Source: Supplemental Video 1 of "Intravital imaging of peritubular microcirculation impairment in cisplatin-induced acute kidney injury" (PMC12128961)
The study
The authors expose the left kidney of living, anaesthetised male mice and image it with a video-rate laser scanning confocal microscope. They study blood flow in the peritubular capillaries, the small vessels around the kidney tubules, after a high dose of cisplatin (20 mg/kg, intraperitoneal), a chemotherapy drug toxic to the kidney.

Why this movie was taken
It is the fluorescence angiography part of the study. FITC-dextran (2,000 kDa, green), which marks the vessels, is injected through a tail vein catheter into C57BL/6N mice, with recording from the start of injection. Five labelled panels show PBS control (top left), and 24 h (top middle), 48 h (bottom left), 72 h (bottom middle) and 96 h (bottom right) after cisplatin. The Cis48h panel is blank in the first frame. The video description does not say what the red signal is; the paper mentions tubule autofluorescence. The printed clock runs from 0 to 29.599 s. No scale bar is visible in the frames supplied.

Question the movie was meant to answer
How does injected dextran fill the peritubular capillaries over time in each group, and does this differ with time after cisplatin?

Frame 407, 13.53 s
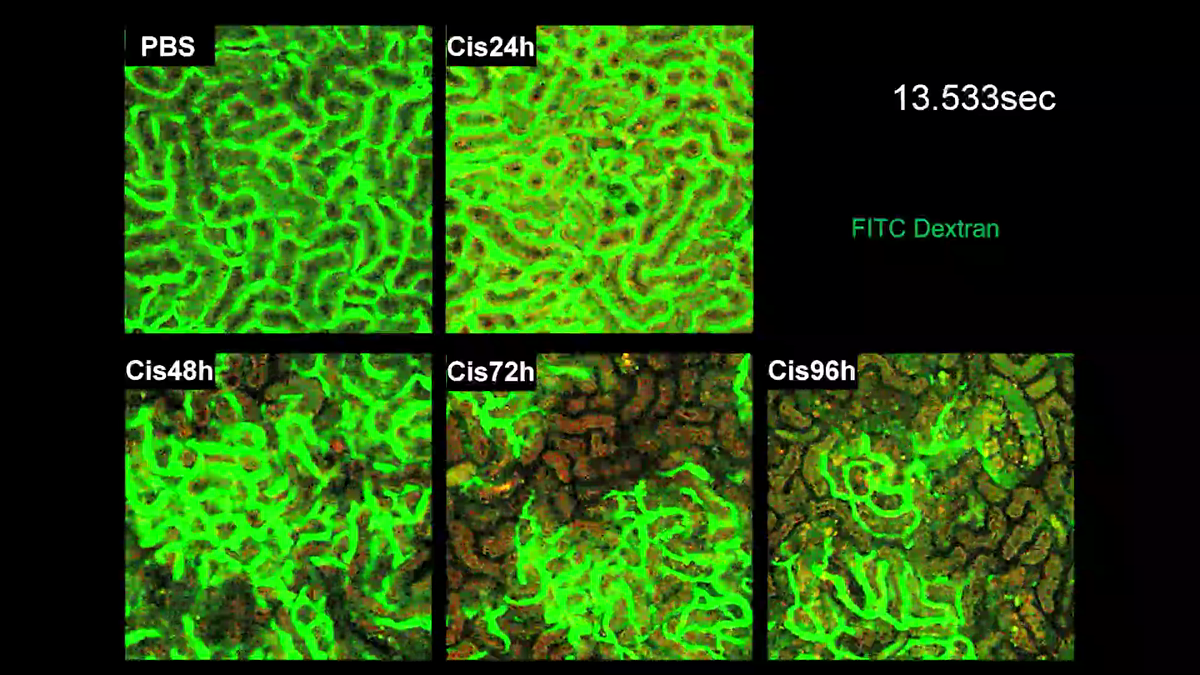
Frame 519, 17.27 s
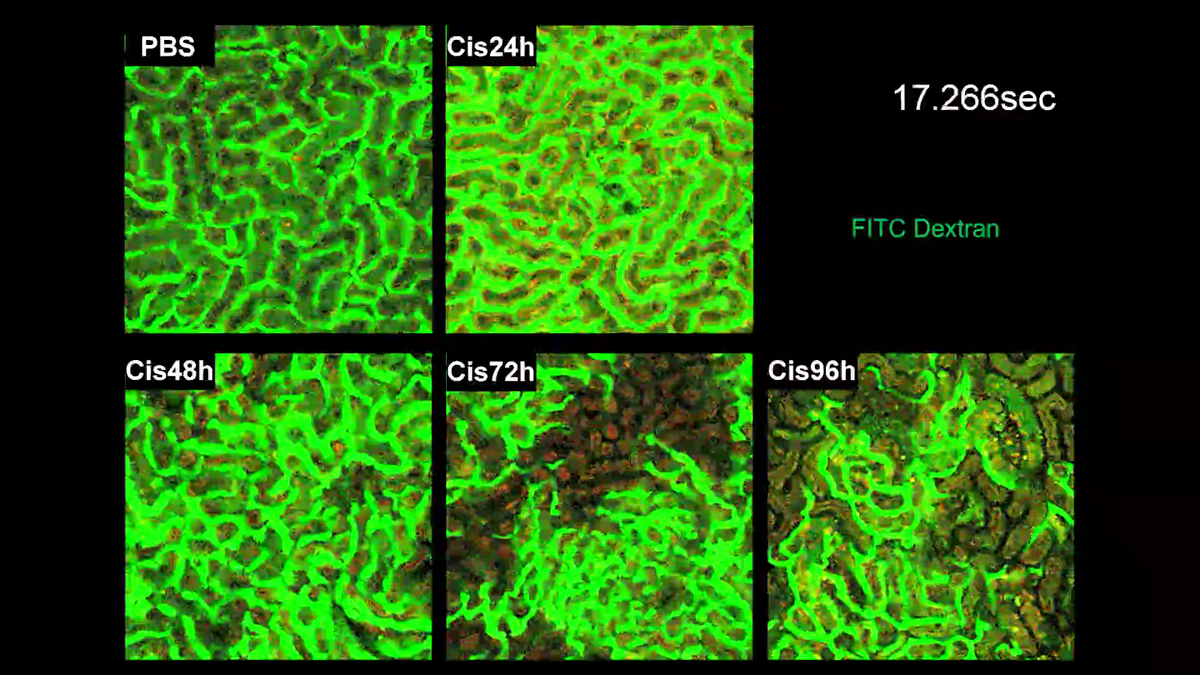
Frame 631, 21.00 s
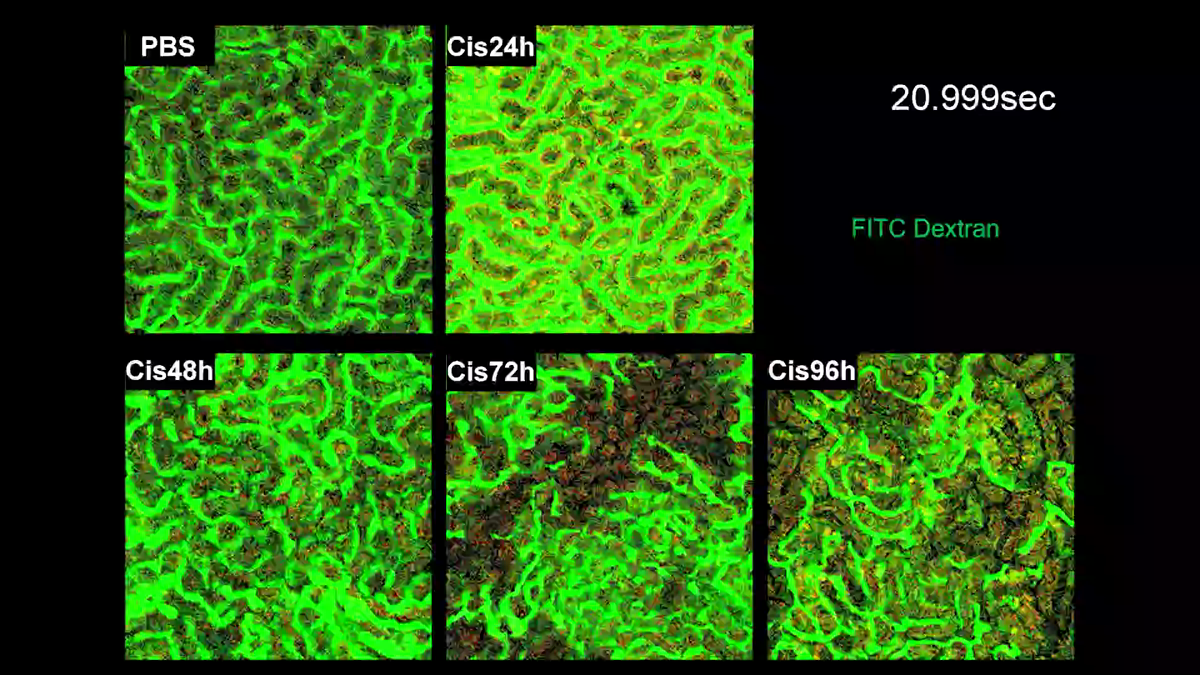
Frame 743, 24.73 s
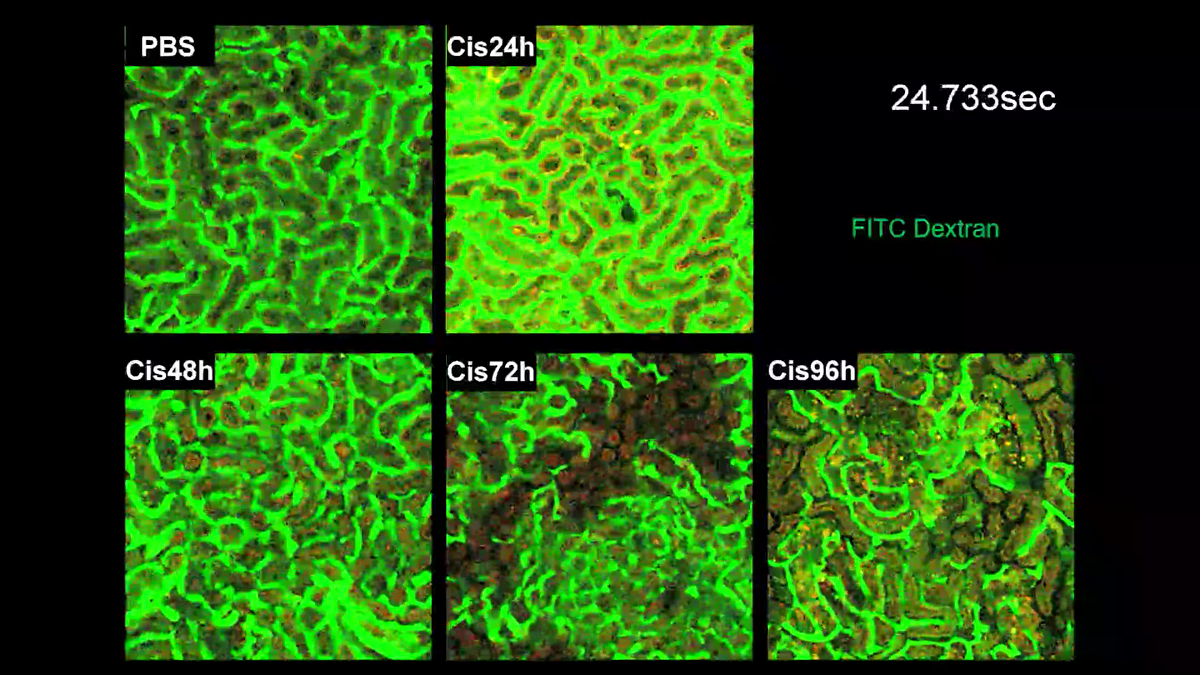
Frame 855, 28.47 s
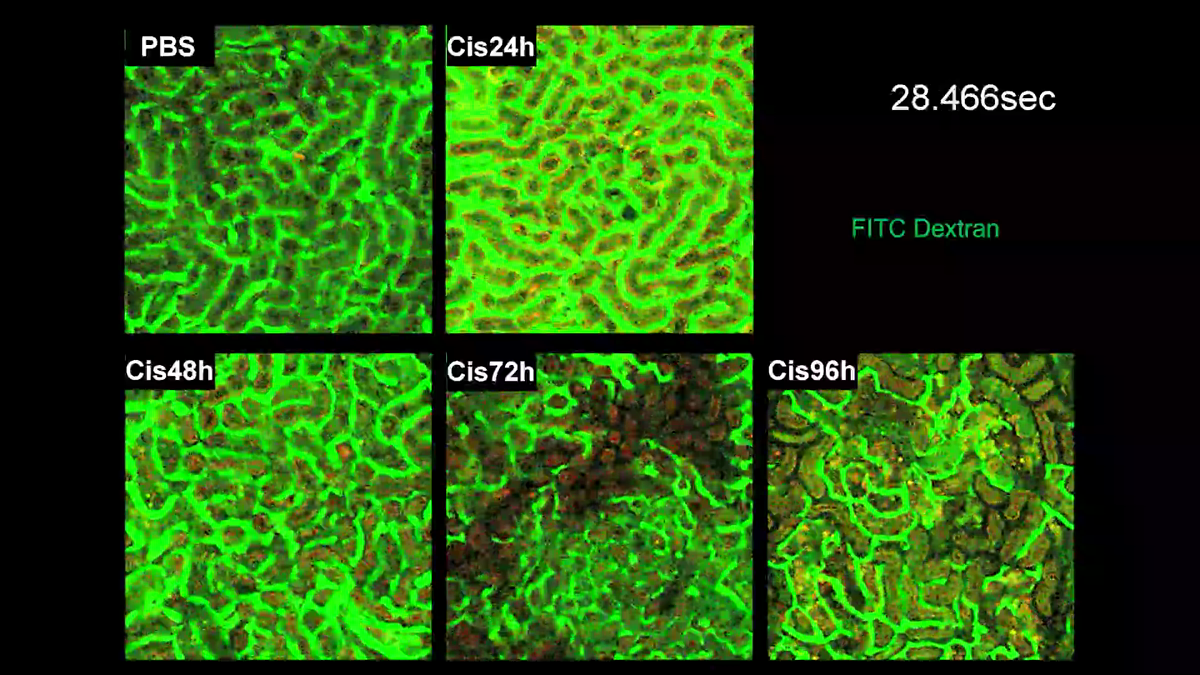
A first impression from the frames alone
Unserved spaces at 96 h stay wide and dark, which fits poorly with simple squeezing shut. Seen: dark gaps around the unserved 96 h tubules remain distinct and look about as wide as many neighbouring dye-filled capillaries; the 48-96 h fields also show more obvious intertubular gaps before dye than PBS or 24 h. Inference: if capillaries were flattened by swollen tubules, narrow gaps would be expected. Open gaps fit better with capillaries packed with unlabelled blood, an upstream block, or interstitial oedema around collapsed vessels. This could narrow the mechanisms that the notes left open. Display saturation widens filled vessels and limits the comparison.

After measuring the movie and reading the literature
Unperfused kidney gaps stay wide after cisplatin
In the cisplatin kidney fields measured, the dark spaces beside unperfused tubules were not narrower than in control fields, which argues against tubules swelling shut on their vessels, but another movie suggests the dark space is often wider than the vessel inside it, so its width does not show that the vessel is open.

If swollen tubules were throttling their capillaries after cisplatin, the spaces beside unperfused tubules should be pinched. In most of the fields measured they were not. I averaged each field before dye arrived, measured the dark gaps between autofluorescent tubules, and only then sorted them by whether dye came. Unserved gaps were not narrower than served ones in 2 of 3 fields: 9.9 versus 7.9 px at 96 h (110 and 2,494 positions) and 8.2 versus 8.4 px at 72 h. In the third, the 96 h field of Video 2, they were narrower, 9.5 versus 12.0 px. In all three they were not narrower than PBS gaps of the same movie. There is one field per group and depth is unmatched. The observation in Video 1 stands; persistence to the end was judged by eye.

What remains untested is cause. No vessel-wall or red-cell label could be read in an unserved gap, so open, collapsed and packed capillaries were not distinguished directly.

The first reader's inference goes half way. In Video 2 the large dextran nearly fills the gap in PBS (8.5 of 9.0 px, some saturation) but about two thirds of it at 96 h (8 of 12 px). At 72 h in Video 1 it nearly fills it (8.0 of 8.4 px), which goes against a general rule. In gaps the large dextran left dark, a 4 kDa tracer rose by more than 30 grey levels at 80% of 1,468 positions within 27 s, with tubule interiors rising 22 and green rising at 3%. In the wider of these gaps it peaked in the middle, and a picture at 1 h shows a thread between dark rims. Yet a stricter re-measurement found a distinct centre at only 32% of positions at 27 s and 52% at 1 h. So the dark gap is often wider than the channel, not always. What the rims are, tubule wall or other tissue, is inference.

"Wide gap" therefore cannot be read as "open capillary". An upstream block, narrowed channels or oedema all remain possible; solid red-cell packing is less likely because small tracer enters.

The source paper already reaches the main conclusion: tubular area falls, so swelling is not the primary cause. Capillary constriction and red-cell trapping are known in ischaemic kidney. What it does not remark on is that gaps dark to large dextran take up a small one. That rests on one field and a still FITC picture, and needs co-injected dyes with an endothelial label.

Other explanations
These overlap, so figures need not add to 100%.
1) Capillaries packed with unlabelled red cells. For: stasis leaves gaps wide and dark. Against: 80% of 1,468 FITC-dark positions gain >30 grey levels of 4 kDa tracer by 27 s (median +61; tubule interior +22, so part is background) and 5% stay dark to both; no dark core in the median profile. Plasma seeping between cells could admit tracer. Not tested with labelled cells. About 20%.
2) Interstitial oedema around collapsed vessels. For: gaps wider than the dye column at 48 and 96 h; small tracer entering, with nearly flat profiles in re-detected gaps. Against: rims darker than the centre in the picture and at about half of positions at 1 h. About 25%.
3) Upstream block or pericyte/arteriolar constriction. For: block-like unfilled territories and patchy late fill. Compatible with all of the above; not testable here.
4) Tubule swelling compressing capillaries. For: unserved gaps were narrower than served ones in Video 2 (9.5 versus 12.0 px). Against: not narrower than PBS, and tubular area falls. About 10%.
5) Imaging artefact. Blur widens all gaps; depth is unmatched; some gaps could have filled after 30 s. Limits between-group comparison; about 10% as the main cause.

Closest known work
Nearest, PMC12128961 (source, opened): same conclusion against swelling from whole-field tubular area; left as new is the gap-by-gap comparison and the small-tracer reading. PMC8947765 (opened, passages): ischaemic rat kidney, perfused cortical peritubular capillary length down 67%, constriction near pericytes, arterioles not narrowed; same kind of capillary-level non-perfusion, but ischaemia and no gap width. PMC10519276 (opened, passages): red-cell trapping engorges medullary and, after clamping, cortical capillaries and extravasates plasma; a model for wide blocked vessels, but ischaemic and not intravital cisplatin. PMC12996993 and PMC5974049 (search abstracts only): vascular and tubular casts after ischaemia; reduced peritubular lumen after ischaemia-reperfusion in pigs.

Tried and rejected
Comparing gaps with dye-filled vessels directly: saturation widens vessels, so pre-dye gap widths were used. Threshold masks in PBS/24 h mix lumens with gaps; replaced by wash-in sorting. The Video 2 baseline in checks includes frames after the picture changes at frame 61, so its green is contaminated; gap widths were repeated on frames 10-58, but the served/unserved split was not. A uniform central thread at all times: not supported, profiles are flat at many positions. Radial profiles around filled tubules: the script stopped before they ran. CD31 (Video 7) and labelled red cells (Video 4) could not be matched to unserved gaps.

